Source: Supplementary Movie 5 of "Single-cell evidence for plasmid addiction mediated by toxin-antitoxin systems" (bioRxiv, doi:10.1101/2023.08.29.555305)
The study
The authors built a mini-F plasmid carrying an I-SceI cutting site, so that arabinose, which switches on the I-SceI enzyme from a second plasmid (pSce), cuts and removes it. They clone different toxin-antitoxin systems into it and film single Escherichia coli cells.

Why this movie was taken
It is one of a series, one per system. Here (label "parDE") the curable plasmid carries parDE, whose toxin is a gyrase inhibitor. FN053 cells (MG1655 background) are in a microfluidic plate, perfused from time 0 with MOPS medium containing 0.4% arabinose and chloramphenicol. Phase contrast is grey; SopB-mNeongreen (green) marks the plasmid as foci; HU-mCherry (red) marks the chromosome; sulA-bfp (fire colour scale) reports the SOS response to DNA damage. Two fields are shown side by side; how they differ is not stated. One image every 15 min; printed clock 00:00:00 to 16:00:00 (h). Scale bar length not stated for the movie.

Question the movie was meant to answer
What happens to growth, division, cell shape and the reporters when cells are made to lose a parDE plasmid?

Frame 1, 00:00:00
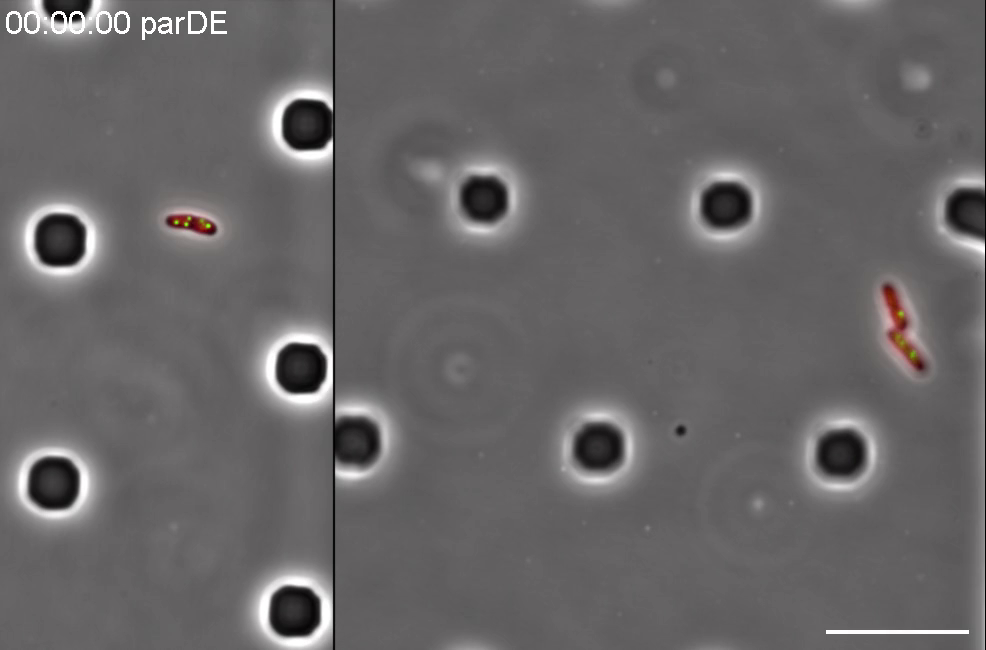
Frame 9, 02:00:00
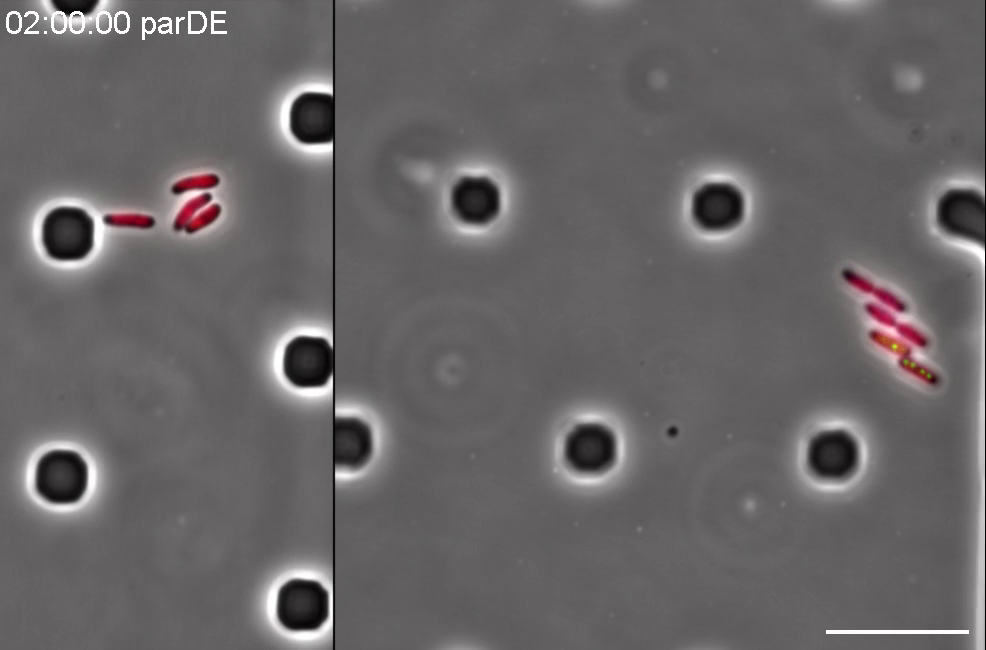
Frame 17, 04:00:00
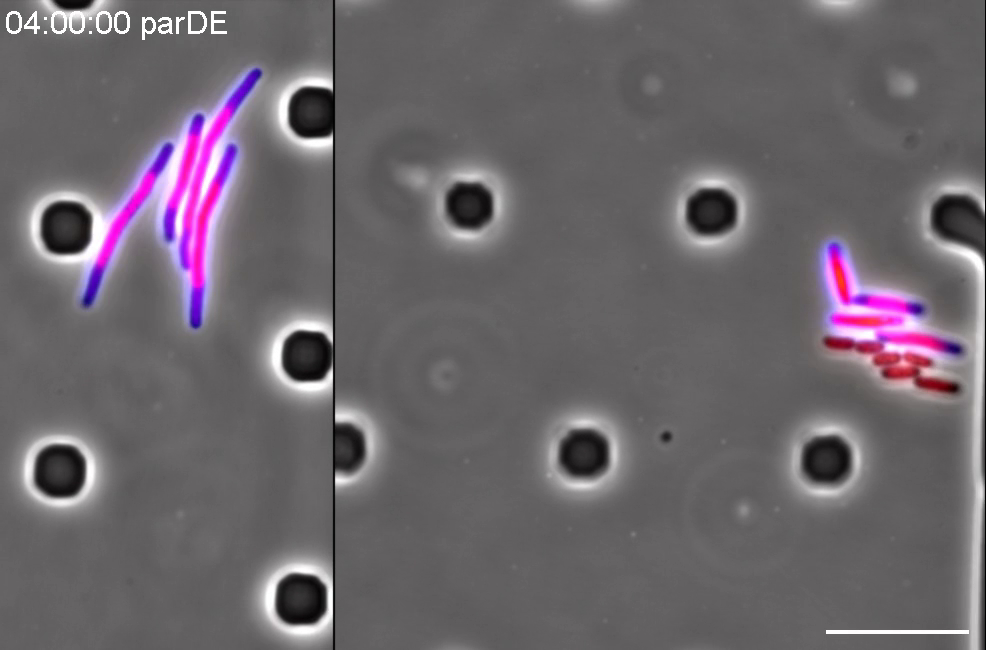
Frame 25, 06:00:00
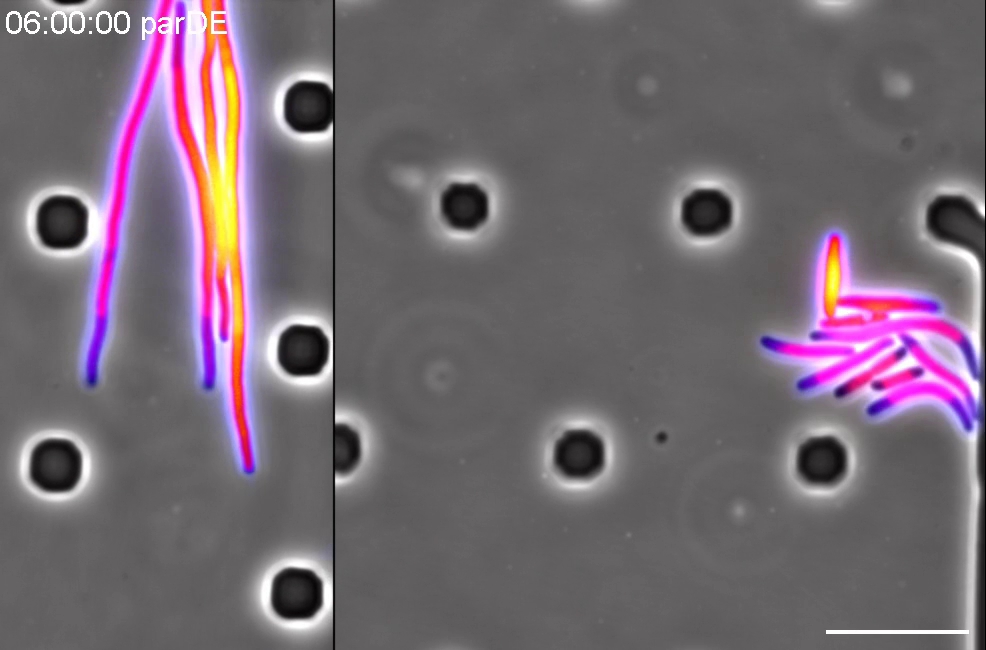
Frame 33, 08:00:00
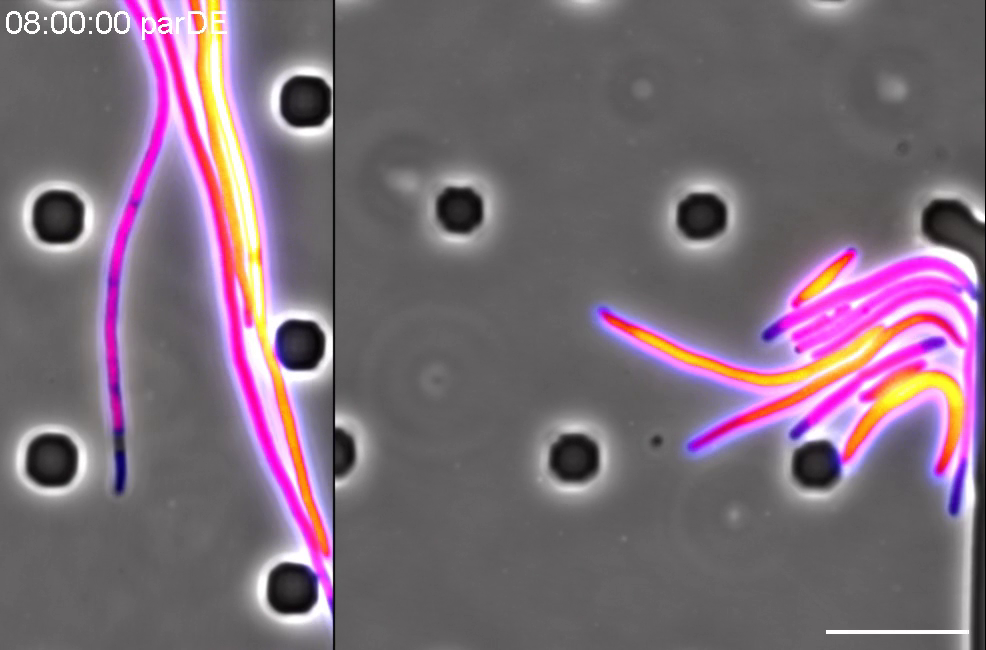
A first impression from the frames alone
Each of two last sister pairs splits into one strongly SOS-positive staller and one filament. The upper cell gives two cells that each divide once more at about 02:00-02:30. By 03:30 one member of each pair has the stronger sulA-bfp signal. Those two become the bright spindle-shaped rod that stops elongating and the thin rod that develops gaps from about 04:15. Their apparent sisters are dimmer and grow into long filaments. The notes record two stallers but not that they seem to fall one per sister pair. With the same plasmid-loss time and medium, this suggests that fate is set at or just after the last division, by unequal ParE/ParD, unequal breaks, or a chromosome damaged at septation. If orientation was kept as cells slid past each other, the staller takes the older pole in one pair and the younger in the other, so pole age alone seems a poor explanation. Two pairs could also match by chance.

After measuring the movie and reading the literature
Sister bacteria react differently to losing a plasmid
After bacteria lost a plasmid that left them poisoned by its toxin, two pairs of newly divided sisters each gave one strongly alarmed cell that stopped growing and one that later became a long filament, but such a split is what chance alone would usually give.

Whether division deals sister cells opposite fates cannot be decided here: the pairing test found no excess of unlike sisters, on a sample too small to settle it, and neither toxin nor DNA breaks are visible.

When Escherichia coli loses a parDE plasmid, labile antitoxin decays and ParE poisons gyrase (established knowledge). The first reader noticed that two cells which stopped growing seemed to fall one in each of two sister pairs. The lineage is right, in 2 of 2 last pairs of the upper cell: the bright spindle A1 is sister to A2, and the thin rod B1 to B2. At 02:00 all four are 31-35 px long with low sulA-bfp. By 04:00 the estimated SOS level is 116 against 55 in pair A and 95 against 26 in pair B. At 02:30 the order in pair A was the reverse, 8 against 11. In pair B the SOS gap precedes any gap in length, so growth dilution did not start it.

Growth is less tidy. B1 stays near 70 px while B2 reaches 196 px by 06:00. A1 and A2 gain 22 and 25 px from 04:00 to 06:00; A2 becomes a long filament only later.

With two stallers among four cells, one per pair is expected two times in three. Over five measured pairs, sisters differ in growth less than random pairs overall and about equally within clades. The other five pairs have no staller; the left field's two pairs all filament, by eye (a check and the opening sheets). Strong SOS does not mark stallers alone, since some lower-lineage cells become bright long filaments. HU at 02:00 is 24% lower in A1 than A2 but near equal in pair B. Pole age disagrees between the two pairs.

In the ccdAB movie, one of four measured sister pairs is strongly unlike, one moderately and two are similar. The survivor arrowed in Figure 3A is, by eye, sister to an SOS-positive branch. The empty-vector movie was viewed only at low power, so the control is untested.

The source paper plots a wide spread of SOS and fate for ccd and says parDE is similar; no sister comparison was found in the text searched or in Figures 3 and 5. Mixed fates under ciprofloxacin, another gyrase poison, are already published. What remains new is the followed lineage of two sister pairs and when their SOS parts. I read it as ordinary single-cell variation after gyrase poisoning (about 65%, inferred). Tagged ParE, a break marker and many tracked pairs would decide.

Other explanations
1. Unequal allocation at division (toxin/antitoxin, or a chromosome broken at septation): about 20%. For: SOS diverges within an hour of division in 2 of 2 pairs; HU is 24% lower in A1 at 02:00. Against: HU is near equal in pair B; pair A growth splits only after 06:00; no excess discordance. Molecules unmeasured.
2. Pole age: about 5%. A1 keeps the older pole, B1 the newer (orientation read); 2 pairs only, so it is weakened, not excluded.
3. Display or haze artefact: under 5% as the whole explanation. Fire is non-monotonic in blue, red saturates, and B1 lies between bright cells, so its SOS is the less certain; A1 has a free flank and is brightest, and B1's arrest is a length measurement.
4. Dilution by growth: adds to the later gap, since B2 nearly triples in length from 03:30 to 06:00; it cannot start it in pair B. In pair A, A2 was already longer at 03:30 (66 vs 56 px), so a small share there is possible.

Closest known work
PMC12759072 (opened, keyword passages) is nearest: E. coli under ciprofloxacin, also a gyrase poison; some cells filament, some stop without filamenting, with high- and low-SOS groups among dying cells. Same mixed fates; differs in using a drug, and no sister comparison appears in the passages read. PMC10899753 (source paper, published; opened by keyword): same system, per-cell SOS spread and fate for ccd. Abstracts only, not opened: PMC5559607 (how fast E. coli sisters diverge in phenotype; no toxin or SOS in the lines seen), PMC2994835 (uneven expression of LexA-controlled genes), PMC11925232 (ParE inhibits gyrase and sustains breaks). Left as new: a followed lineage of sisters after parDE plasmid loss, with the time at which their SOS parts, in 2 pairs.

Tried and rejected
Automatic mask tracking failed once glow merged the cells, so hand-placed axes on a saturation image were used. Inverting Fire is ambiguous between the rising and falling blue branch; branches were chosen by continuity, with raw blue-minus-green as a check. L2a was considered as a third staller: it is slow, not stalled, and lengthens later; counting it, one per pair is still expected with p = 0.67-0.77. HU at birth as a predictor: lower in A1 only. Left-field lengths were not measured because cells leave the frame. B1's late fragments were not resolved.

